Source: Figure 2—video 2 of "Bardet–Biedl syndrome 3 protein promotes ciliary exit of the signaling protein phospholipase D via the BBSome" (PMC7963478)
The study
The authors use the green alga Chlamydomonas reinhardtii to ask how BBS3 and the BBSome, a complex of Bardet–Biedl syndrome proteins that acts as a cargo adaptor for intraflagellar transport (IFT, motor-driven traffic along the cilium), reach and behave in cilia, and whether each depends on the other.

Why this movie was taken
It is one of a pair comparing BBS3 tagged with yellow fluorescent protein (BBS3::YFP) in control CC-125 cells and in bbs1-1 cells, a null mutant for the BBSome subunit BBS1. This file is the bbs1-1 strain. It is live total internal reflection fluorescence (TIRF) imaging with a 100× objective; the single greyscale panel shows YFP signal, so brightness reports BBS3::YFP. Acquired at about 15 frames per second and played in real time; many file frames are duplicates. No clock or scale bar is printed, and base and tip are not labelled.

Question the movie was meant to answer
In cells lacking BBS1, how is BBS3::YFP distributed in the cilium, and does it move along it, and if so how?

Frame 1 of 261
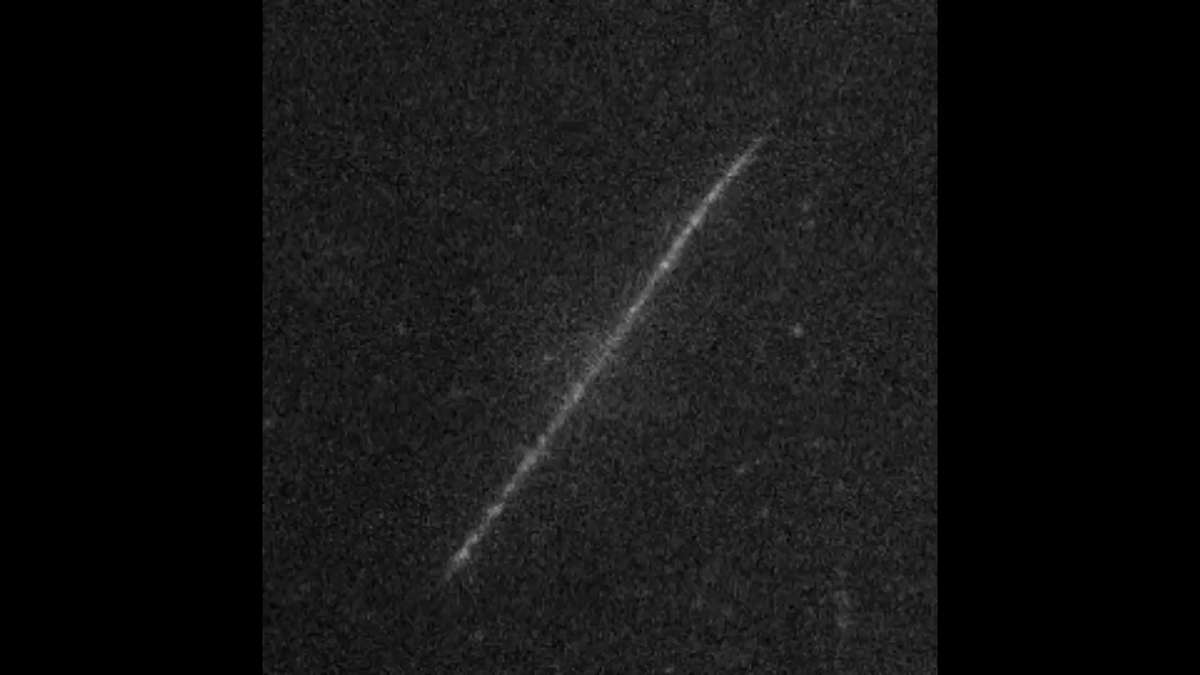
A Chlamydomonas cell normally swims or glides with two cilia, each a microtubule axoneme wrapped in membrane. Kinesin-2 carries IFT trains to the tip and dynein-1b returns them. The BBSome rides these trains as an adaptor that helps export membrane proteins. BBS3 (ARL6) is an Arf-like GTPase; in other systems its GTP-bound form binds membrane and recruits the BBSome there. This bbs1-1 cell lacks BBS1, so the movie asks whether BBS3 still enters the cilium and, if so, whether it rides IFT, diffuses or stays put without an intact BBSome.

BBS3::YFP is already inside the cilium, so its entry does not strictly require BBS1. It spreads along the whole visible length as a faint, nearly continuous line, with slightly brighter patches and no dominant accumulation at either end. The dim haze around the middle is probably out-of-focus fluorescence from the cell body. If so, the line is two cilia stretched in opposite directions on the glass, as in gliding cells, with bases near the centre and tips at the outer ends. A single frame cannot show movement: the patches could be train-bound BBS3, membrane-associated clusters, or chance crowding of diffusing molecules and noise.

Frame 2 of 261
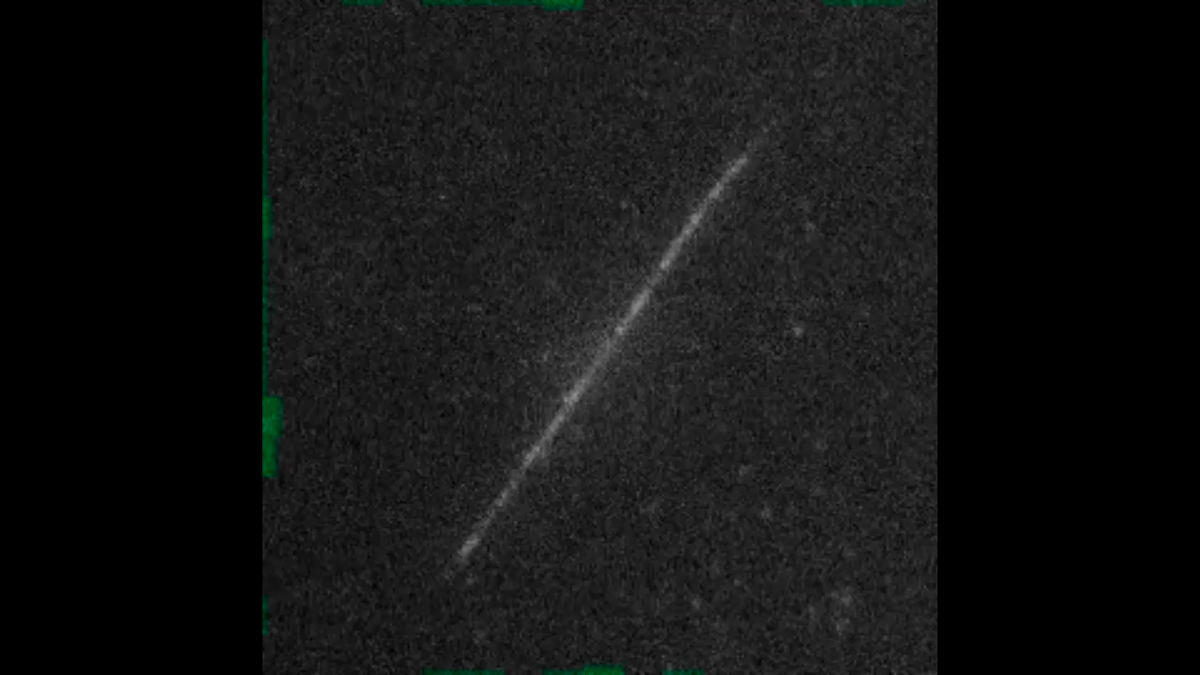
BBS3::YFP molecules in the bbs1-1 cilia are probably redistributing within a fraction of a second. The overall line of signal is unchanged, but its faint bright patches have not kept their places: those of the first frame are mostly gone, and others have appeared elsewhere along both arms. An isolated speck on the glass beside the cell stays put, so the stage did not shift.

If the two arms span roughly 20 µm and the frames are about 1/15 s apart, an IFT train at the usual 2–3 µm/s would advance only 0.1–0.2 µm, so a train should reappear almost where it was. This reshuffling fits freely diffusing BBS3 better than stable trains or fixed clusters, though noise in such dim signal could look the same. One pair of frames cannot rule out occasional transport.

The outermost stretch of one arm is fainter, perhaps through a chance fluctuation or slight lift from the TIRF field; it need not mean BBS3 left the tip.

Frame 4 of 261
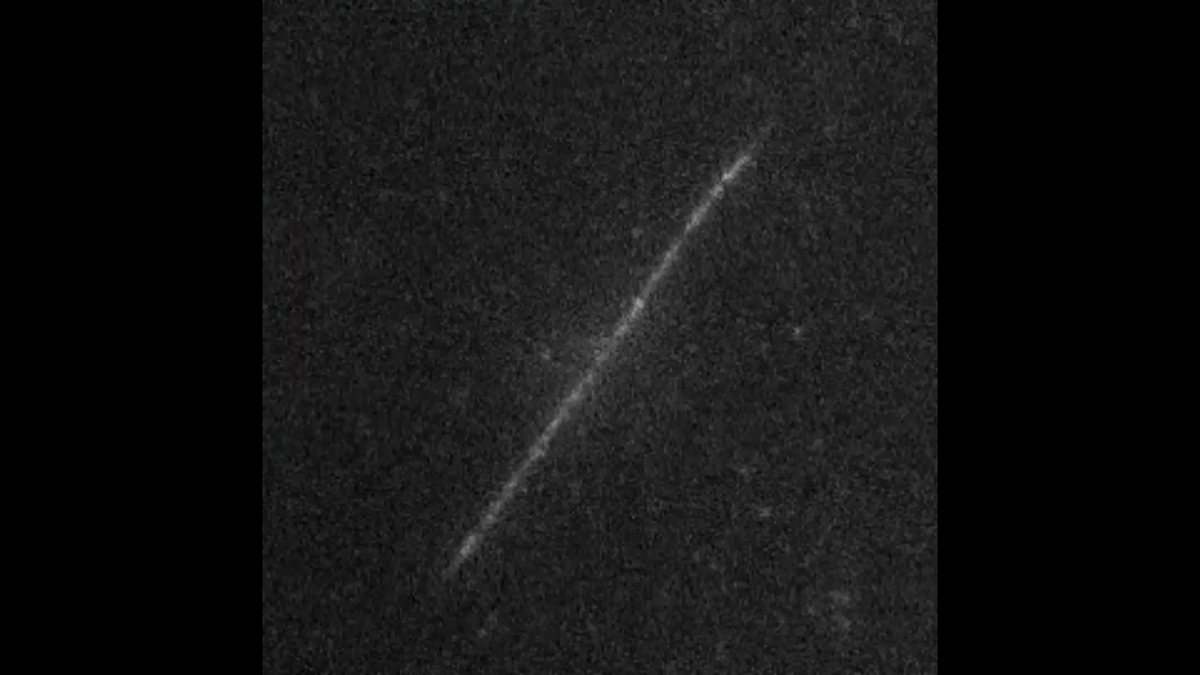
BBS3::YFP still occupies both bbs1-1 cilia along their length, and no patch can be followed travelling toward a tip or base. Along most of both arms the brightness keeps rearranging: patches midway along one arm have evened out, while a stretch nearer its outer end has brightened. This remains compatible with rapid diffusion of BBS3 along the membrane or in the ciliary matrix, although changes this small are close to the noise.

Not everything reshuffles, which tempers the previous note. One spot near the presumed cell-body region and one patch near the opposite arm's outer end are seen again at almost the same places. These could be molecules briefly held at the membrane or axoneme, or chance recurrences. At most about 0.13 s has passed, so a train would have moved only about 0.3–0.4 µm, and slow or paused transport cannot be excluded. A longer series is needed to show whether either spot follows a steady track.

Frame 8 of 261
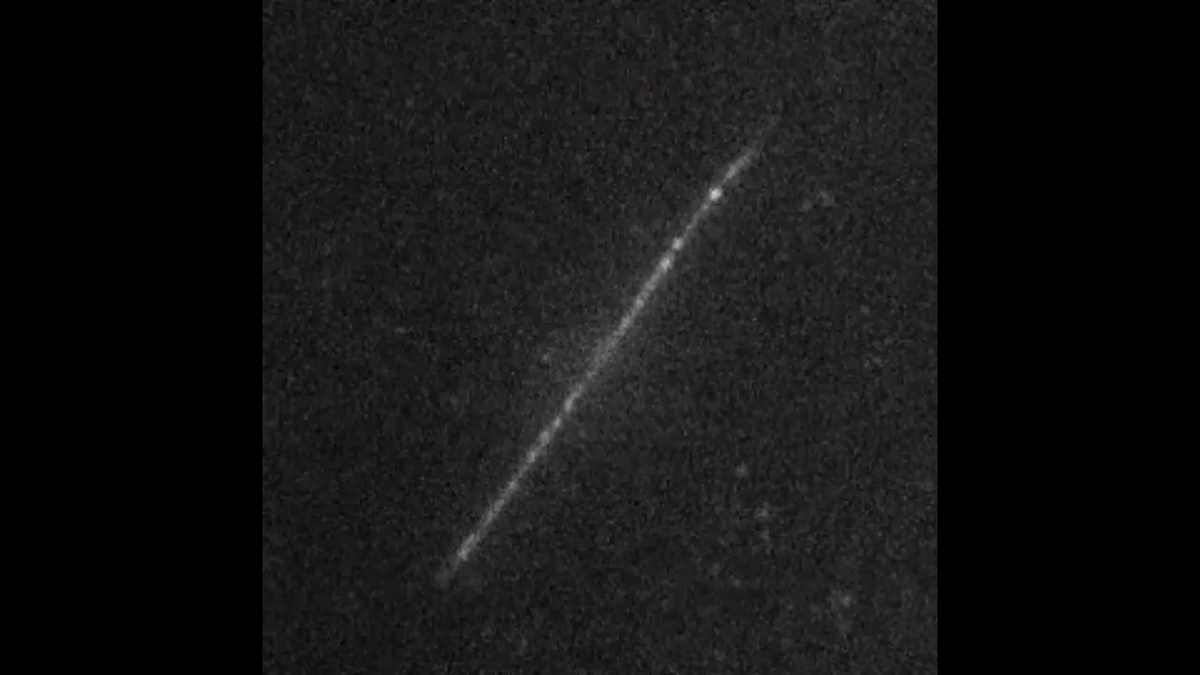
BBS3::YFP in the bbs1-1 cilia now shows a few compact foci above the diffuse pool. The strongest lies in the outer part of one arm, and a close pair lies nearer the presumed cell body. They probably report several BBS3 molecules briefly close together or held at membrane or axoneme, though a moment of sharper focus could also make them stand out.

The foci do not behave like an IFT train. The outer one sharpened where a broader patch had just been and did not shift measurably, whereas a train at 2–3 µm/s would have moved about 0.3–0.4 µm if that step took 0.13 s. The stationary spot near the cell body, noted earlier, kept its place but has dimmed into the line. That fits a short hold or chance recurrence better than processive movement. A paused train remains possible. The rest of the signal still fills both arms and keeps rearranging, as expected if most BBS3 diffuses.

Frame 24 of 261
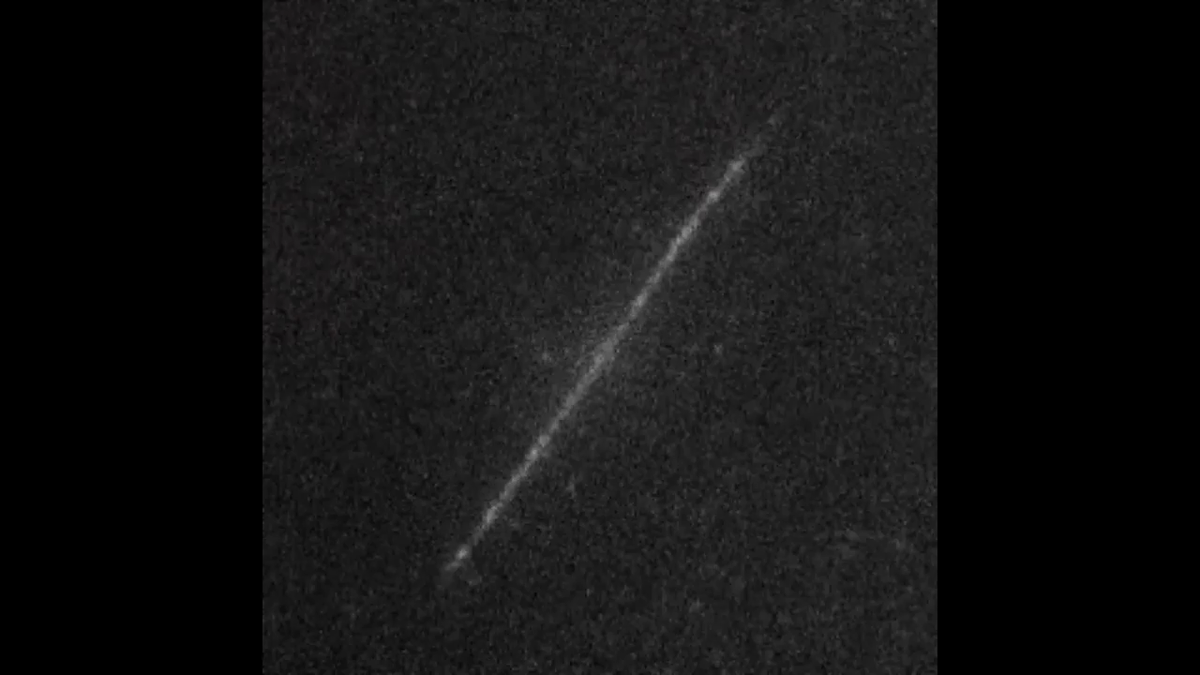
BBS3::YFP continues to fill both bbs1-1 cilia, and its brightest local groupings disperse without turning into moving tracks. This supports a mostly diffusing pool that does not need an intact BBSome to stay spread along the cilium. The strong focus in the outer arm is lost almost at once, with no matching bright spot travelling away. The inner member of the close pair holds its place a little longer, then fades into the line. That probably reflects brief retention at the membrane or axoneme, although chance crowding, blinking or bleaching could look similar.

Weaker patches later form and dissolve along both arms. If the interval lasted about half a second, a train at 2–3 µm/s would have advanced about 1–1.5 µm, a clearly resolvable shift, yet no patch makes such a steady run. A patch near the opposite arm's outer end shows up again, but is not distinct throughout, so lasting anchoring there is unproven. Dim or rare transport beneath the diffuse signal remains possible.

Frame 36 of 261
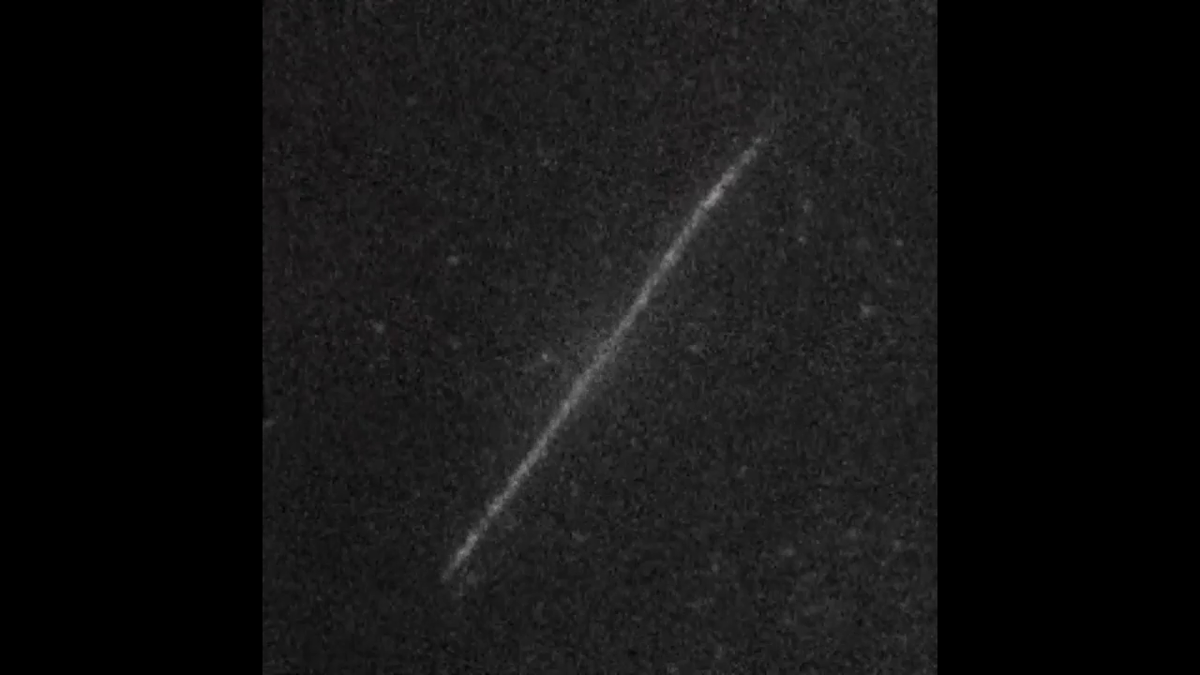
BBS3::YFP in the bbs1-1 cilia seems to mix freely along both arms while signal sometimes lingers at particular sites. About midway out along one arm, a focus appears in nearly the same place several times, weakening once between appearances, before merging into the line. It spreads about 0.3 µm to one side (arms taken as 20 µm), so part of it may come from something stuck beside the cilium. A patch midway along the other arm also holds its position briefly, then fades as signal strengthens nearer the tip.

If this interval lasted about 0.4 s, a train at 2–3 µm/s would have covered about 1 µm, so neither holding patch fits steady IFT. The later brightening near the tip is not a traceable continuation. It would need a jump of about 1 µm between successive images, far faster than IFT.

The recurrent focus could mean transient retention at membrane or axoneme, but its lopsided shape weakens that reading. Alternatively, that stretch may lie closer to the glass, where TIRF brightens passing molecules. Overall spread along both cilia is unchanged.

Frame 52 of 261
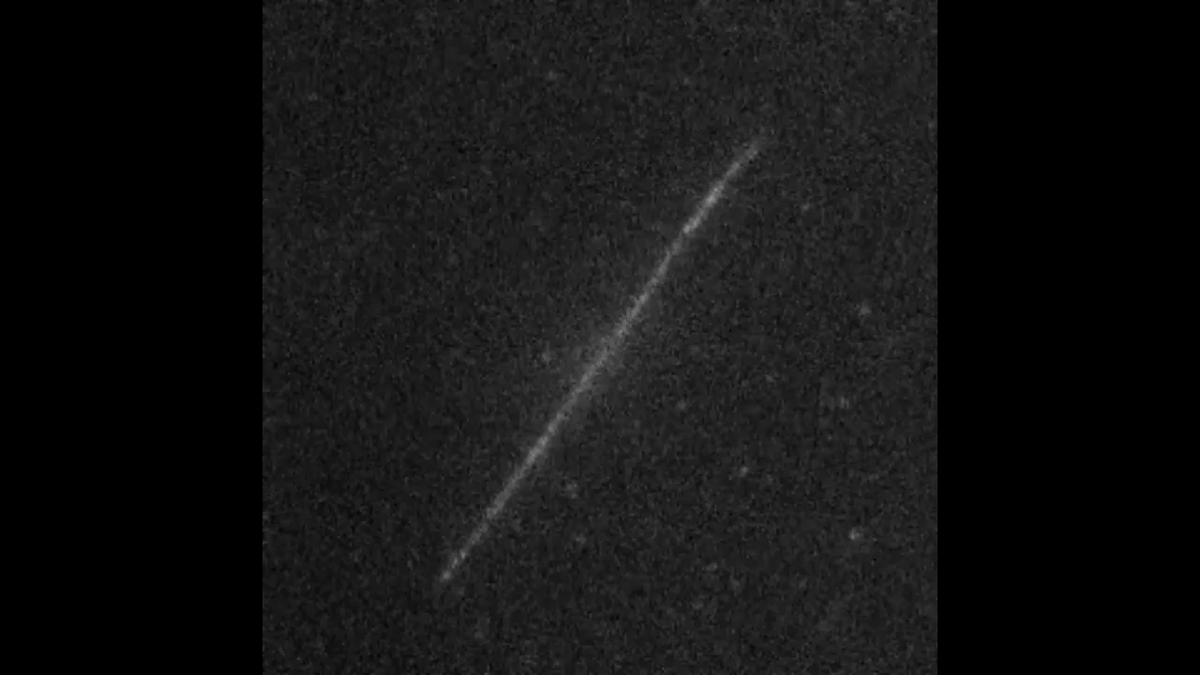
Most BBS3::YFP in the bbs1-1 cilia still behaves as a mixing pool, but one arm gives a faint impression of directed movement. A focus there appears to shift tipward, by roughly 1.3 µm if the two arms span 20 µm. If this took about 0.4 s, the average is near 3.5 µm/s, somewhat above the usual anterograde IFT speed.

I would not call it a train. The steps are uneven: almost none, then a jump, then nearly stationary. Its starting and ending places also lie at or close to sites that were already bright in the first second, so signal switching between two standing sites explains it better than one moving cargo. The focus is indistinct midway, and ends beside a second bright patch farther out that has no clear precursor.

In the outer part of the opposite arm, a small focus recurs at nearly the same site for most of the interval before fading into the line. This could be brief retention at membrane or axoneme, or a stretch closer to the glass. BBS3 still fills both cilia, with no build-up at the tips.

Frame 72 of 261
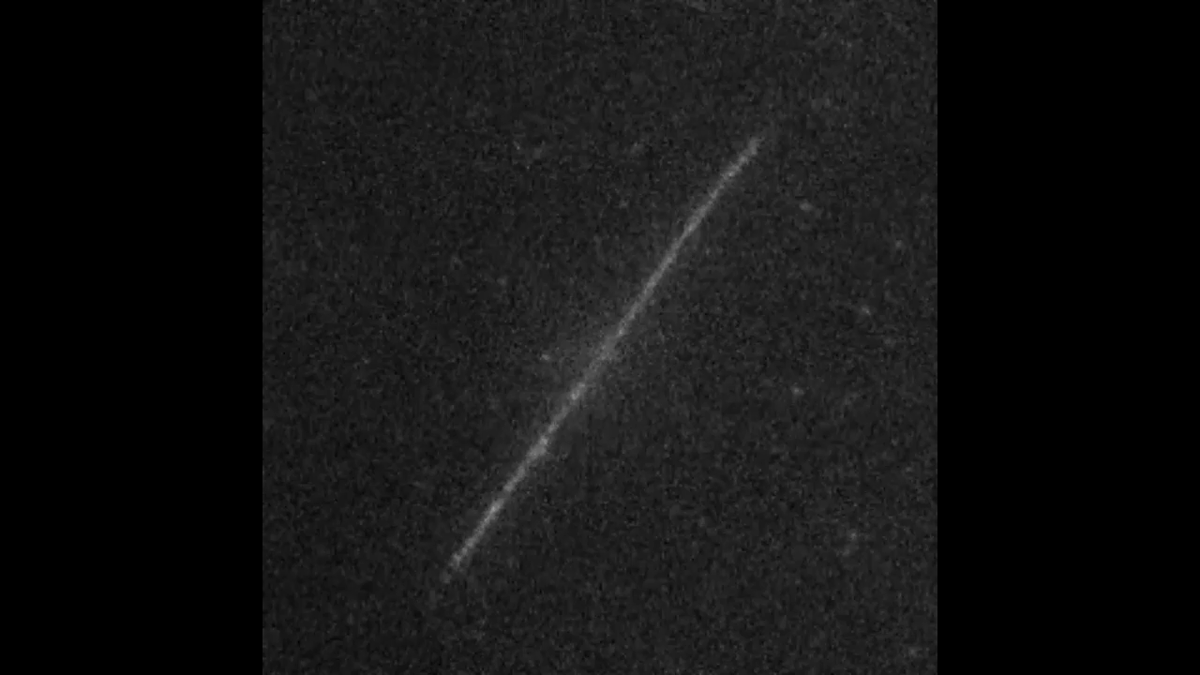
Signal is held for longer at one ciliary site in this bbs1-1 cell, while most of the BBS3::YFP pool keeps mixing. About midway along one arm, in the cilium without the transport candidate, a compact focus persists over roughly the last two-thirds of the interval and drifts by no more than about 0.2 µm. If that took about 0.4 s, an IFT train would have advanced about 1 µm, so this is not a moving train. The focus reaches about 0.3 µm to one side of the cilium, as in its earlier appearances, so something stuck on the glass or a small protrusion contributes to it; BBS3 retained at membrane or axoneme may add to this. Farther out on this arm, a weaker patch fades and returns at one site, suggesting repeated binding or chance crowding.

In the other arm, the candidate track does not continue tipward. Its next clear patch lies closer to the base, and a later brightening near the tip would require a jump far faster than IFT, so chance clustering now seems more likely than transport. BBS3 still spreads along both cilia.

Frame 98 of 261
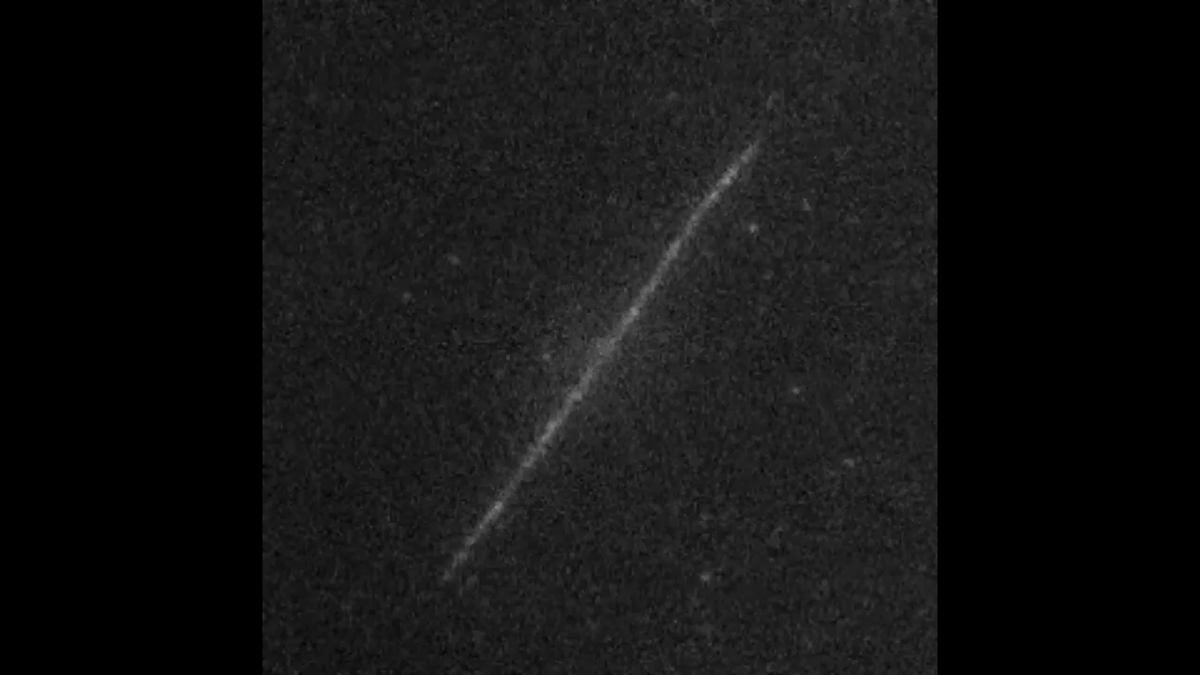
BBS3::YFP in the bbs1-1 cilia keeps forming short-lived groupings within a mixing pool, still without a convincing IFT run. In the arm that held the earlier candidate track, a bright focus in the outer part keeps its place through three successive images (about 0.2 s), drops, and returns at the same site twice later; it sits where the strongest focus flashed in the first half second. Patches then emerge nearer the base. They resemble baseward movement, but linking them needs a jump of about 1.7 µm (arms taken as 20 µm) in roughly 0.07–0.15 s, faster than retrograde IFT at about 3 µm/s (PMC5703605). Fast diffusion with standing bright sites fits better.

The other arm gives a better candidate. A faint, broad streak slants baseward from its outer part toward the midway focus, covering about 3.7 µm in 0.9 s, starting late in the previous interval. At about 4 µm/s it is slightly faster than retrograde IFT, and it barely rises above chance fluctuation, so it may be nothing. The long-held midway focus there lasts only into the early part of this interval, then weakens. BBS3 remains spread along both cilia without lasting tip accumulation.

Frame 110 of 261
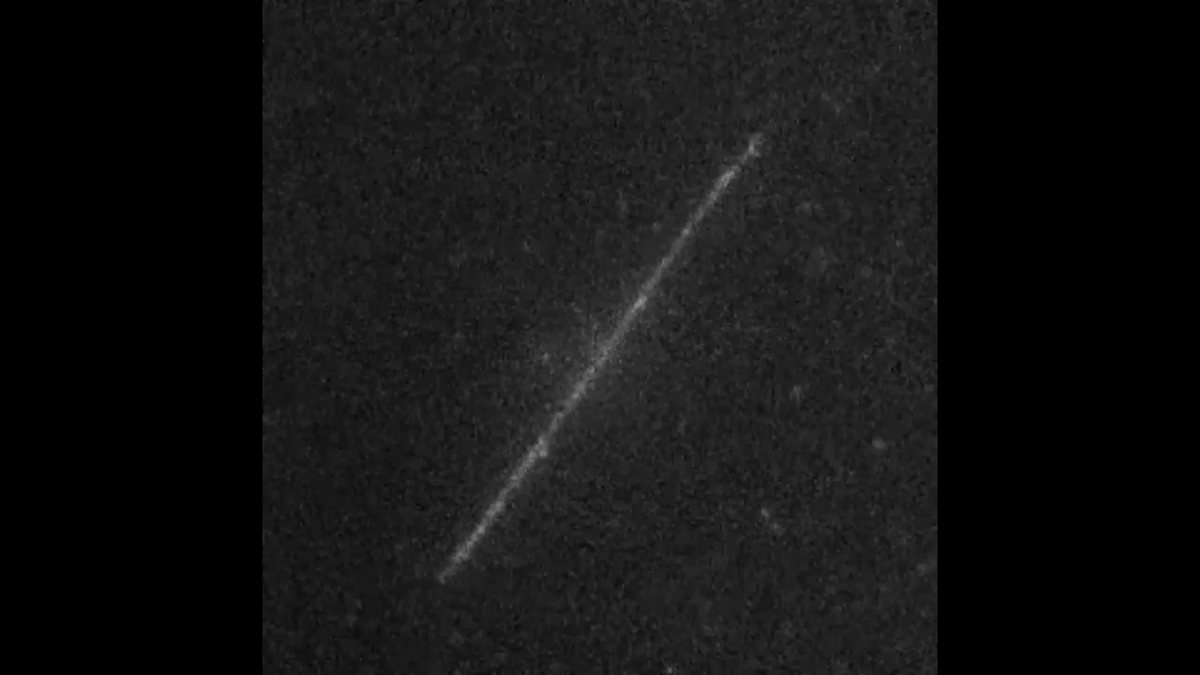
BBS3::YFP exchanges rapidly along most of the bbs1-1 cilia while one site stays bright. About midway along one arm, a focus stays within roughly 0.2–0.3 µm through most of the interval (arms taken as 20 µm), brightest partway through and then weaker. At 2–3 µm/s an IFT train would have moved about 1 µm in 0.4 s, so this is not a moving train. As before, its light reaches to one side of the cilium, and by the last image a bump stands clear of the line. Something bound to the glass beside the cilium, or a small protrusion, therefore probably supplies part of it, and retention of BBS3 on the axoneme cannot be read from it alone. Farther out on this arm, a compact patch sharpens and then spreads into the line.

In the opposite arm, successive patches give an impression of baseward movement. The sequence is indistinct partway, then nearly static, then needs a jump of about 1.2 µm between neighbouring images, too fast for retrograde IFT. Unrelated clusters of diffusing BBS3 explain it better. A small brightening at that arm's tip has just appeared, too brief to call accumulation.

